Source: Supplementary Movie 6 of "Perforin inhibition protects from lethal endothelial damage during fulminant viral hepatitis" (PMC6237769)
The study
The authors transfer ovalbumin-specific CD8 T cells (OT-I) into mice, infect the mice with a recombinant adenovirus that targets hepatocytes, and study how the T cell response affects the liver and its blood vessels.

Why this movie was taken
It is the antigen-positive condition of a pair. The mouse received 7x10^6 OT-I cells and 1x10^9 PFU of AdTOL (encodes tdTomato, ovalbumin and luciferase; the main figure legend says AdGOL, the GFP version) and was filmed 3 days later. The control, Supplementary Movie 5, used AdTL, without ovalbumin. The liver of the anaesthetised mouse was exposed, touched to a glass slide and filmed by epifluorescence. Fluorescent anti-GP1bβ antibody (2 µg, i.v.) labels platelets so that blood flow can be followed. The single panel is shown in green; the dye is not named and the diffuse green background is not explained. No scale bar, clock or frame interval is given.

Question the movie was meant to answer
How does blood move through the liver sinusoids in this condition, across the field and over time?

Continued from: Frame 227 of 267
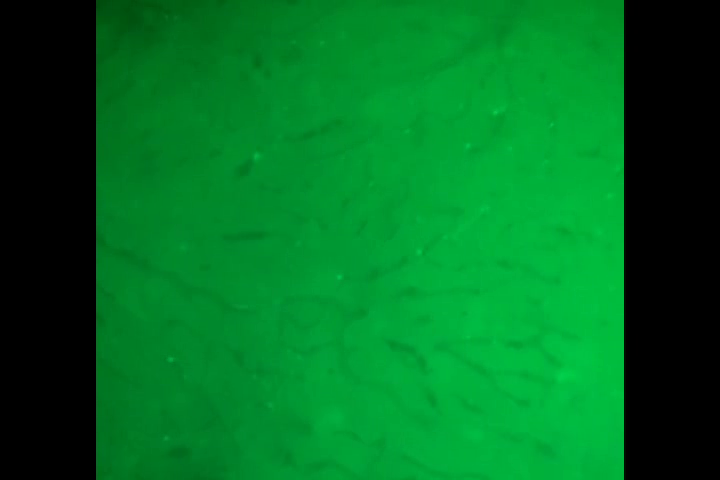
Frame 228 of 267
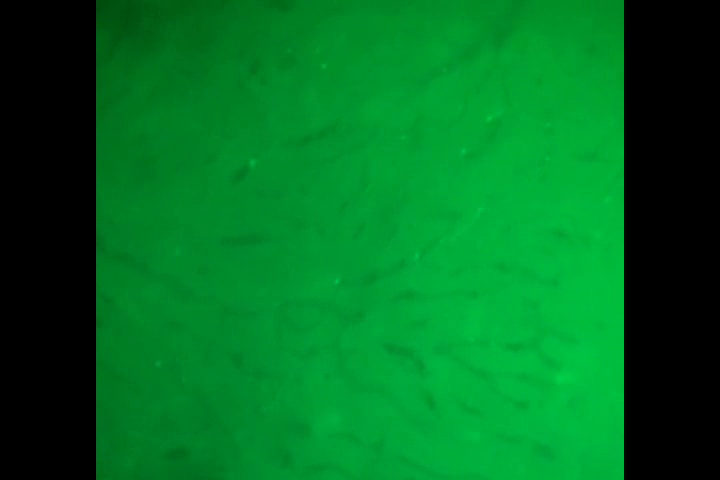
The liver jumps again, on the same rhythm of roughly 60 frames, so this step mostly records a breath. The platelet-bearing plasma pulse has left the loop's upper limb: the streak at the inner end of the long channel is gone, although blur makes it uncertain whether red cells have filled in behind it. Below the long channel, the bright platelet again advances outward by more than the tissue shift, so flow there continues through the breath.

Along the large vessel, a faint platelet seems to move away from the circuit, against the local tissue shift. One step alone would be weak evidence, but platelets ran the same way along this vessel at frames 152–155, so it is open and carries blood away from this region. Nearby, a platelet newly appears while two fainter neighbours move only with the tissue.

The fixed platelet above the junction and the bright adherent one, with its dark body, also just follow the tissue. Several spots vanish together with slight blurring, so focus probably accounts for some losses. Most lower columns are unchanged.

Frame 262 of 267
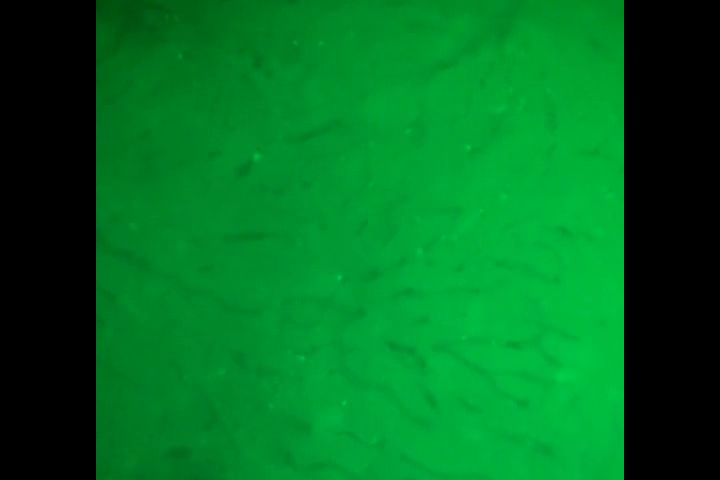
Patchy perfusion persists, and a platelet below the long channel reveals the course of its vessel. The bright platelet there moves outward, pauses near the outer turn for several frames, then rounds a bend and runs back toward the loop in the returning limb, where it slows again. It can be followed almost continuously, so its change of heading comes from a looping channel and flow need not have reversed.

Above the long channel, a diffuse platelet spot creeps steadily outward, away from the loop, then almost stops. No obstruction is visible, so weak pressure or brief tethering could explain its slowing. The long channel's red-cell column darkens early and stays clear, while another platelet leaves the junction along the loop's upper limb.

Far across the tissue, a thin red-cell column develops where two platelets had lain in line, supporting the idea that pale stretches are open, plasma-filled lumens. On the branch above the junction, both arrested platelets hold their places while the outer column fades, without a visible plug growing. Most lower columns keep their pattern, so stasis there remains possible but unproven.

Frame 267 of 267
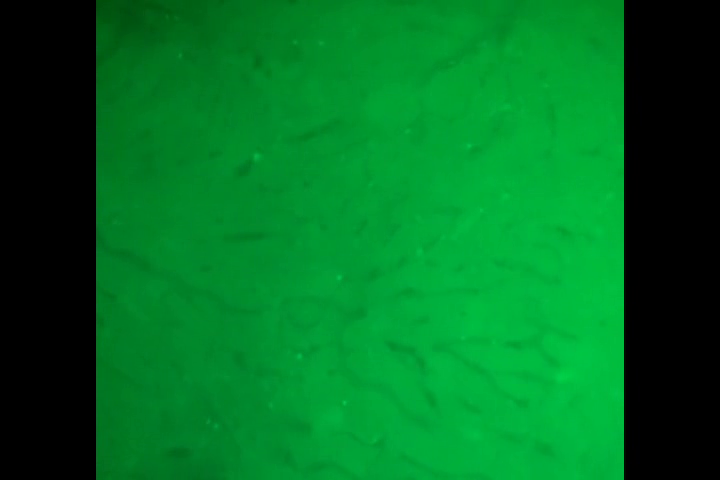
Uneven perfusion continues to the end. The diffuse platelet spot that had almost stopped above the long channel creeps outward again, so its pause was temporary. Below that channel, the platelet in the returning limb of the looping channel fades, while another appears farther away and creeps before a second joins it. Two neighbours are not evidence of a clot.

Red cells again outline the loop, including a curved path across its interior, and remain in the long and curved channels. Far across the tissue, the thin red-cell column becomes more continuous. The platelets fixed above the junction and beside the dark body stay put without a visible plug growing.

Overall, the bed falls into two parts. The circuit, the large vessel and several faint channels carry platelets in consistent directions, from below a quarter of a channel width to more than one width per frame. The darkest columns, including most of the lower fan and a few short isolated segments, neither changed pattern nor let a platelet be seen travelling through them, so they are probably stalled with packed red cells. OT-I recognition of ovalbumin-expressing hepatocytes could underlie this, perhaps through swelling or leukocyte adhesion, but neither is visible here; attributing it to antigen requires the AdTL control.

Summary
Liver sinusoids are narrow, interconnected channels between hepatocyte plates, so small changes in resistance can redistribute their low-pressure flow. Three days after infection, this bed was divided between moving and apparently stationary blood. Red cells appeared as dark columns, probably through haemoglobin absorption, and GP1bβ-labelled platelets as bright points.

In a small circuit around one junction, red-cell columns alternated with paler, platelet-bearing gaps throughout. Every platelet that could be followed left the junction outward: along the curved channel (frames 1–7, 36–38, 116–121), along the loop's upper limb into or toward the long channel (frames 28–36, 120–127, 220–227), or more slowly through the rest of the loop to the same outlet. The large vessel carried platelets away from the circuit (frames 152–155). On the branch above the junction, a held-up red-cell group moved on by frame 110, and its column had faded from the distant bend by frame 162. In contrast, most columns of the lower fan and a few short dark segments did not change. The liver jumped and recoiled at about frames 52, 112, 171 and 229, probably with breathing; a separate focal change at frame 163 caused the shared fading up to frame 170.

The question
Largely answered for where blood moves, less so for how fast. Platelets crossed the circuit, the large vessel and several faint channels, whereas the darkest columns kept their pattern and no platelet was convincingly seen travelling through them. They are probably stalled with packed red cells, although a dense steady stream cannot be fully excluded. There is no scale or frame interval, so "slow" cannot be stated for the whole bed. If the jumps are breaths, the film spans only about four and a half of them. Upper-limb platelets move about one channel width per frame, some 60 or more widths per breath, while the slowest creep at a tenth to a fifth of that. In healthy rats, red cells move at about 0.39 mm/s in sinusoids about 8 µm wide, some 50 widths per second [PMC1550823], so the circuit need not be slow. Arrests are likewise proven only for seconds to a few breaths. In the AdTL control movie, closely spaced, continuous sinusoids converge on large vessels and clearly dark channels occupy about 20% of the field, against about 6% here. That fits lost perfusion with antigen, but the fields, regions and moving stage differ, so it is not a measurement of flow. The cause is not visible.

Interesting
First, the darkest columns are the unmoving ones, while channels with platelet traffic are mostly fainter and fluctuate (frames 1–267). Red cells may be packed where outflow has failed. I am fairly confident of the lack of visible traffic, less so of stasis; labelled red cells or a bolus of plasma dextran would test it.

Second, neighbouring channels fed by one junction carry platelets at speeds differing several-fold, with red cells and plasma alternating (frames 28–49, 120–133 and 217–227). They may partition cells at branch points. The alternation and directions are clear, the cause is not; high-speed filming with portal pressure recorded would help.

Third, a platelet stays fixed beside the branch above the junction throughout, while red cells leave past it and no plug visibly grows (frames 90–112 and 267); another stays beside an unmoving dark body. They may adhere to endothelium, Kupffer cells or leukocytes, or mark halted red cells. The adhesion partner is unknown; confocal stacks with those cells, fibrin and OT-I cells labelled would distinguish these.

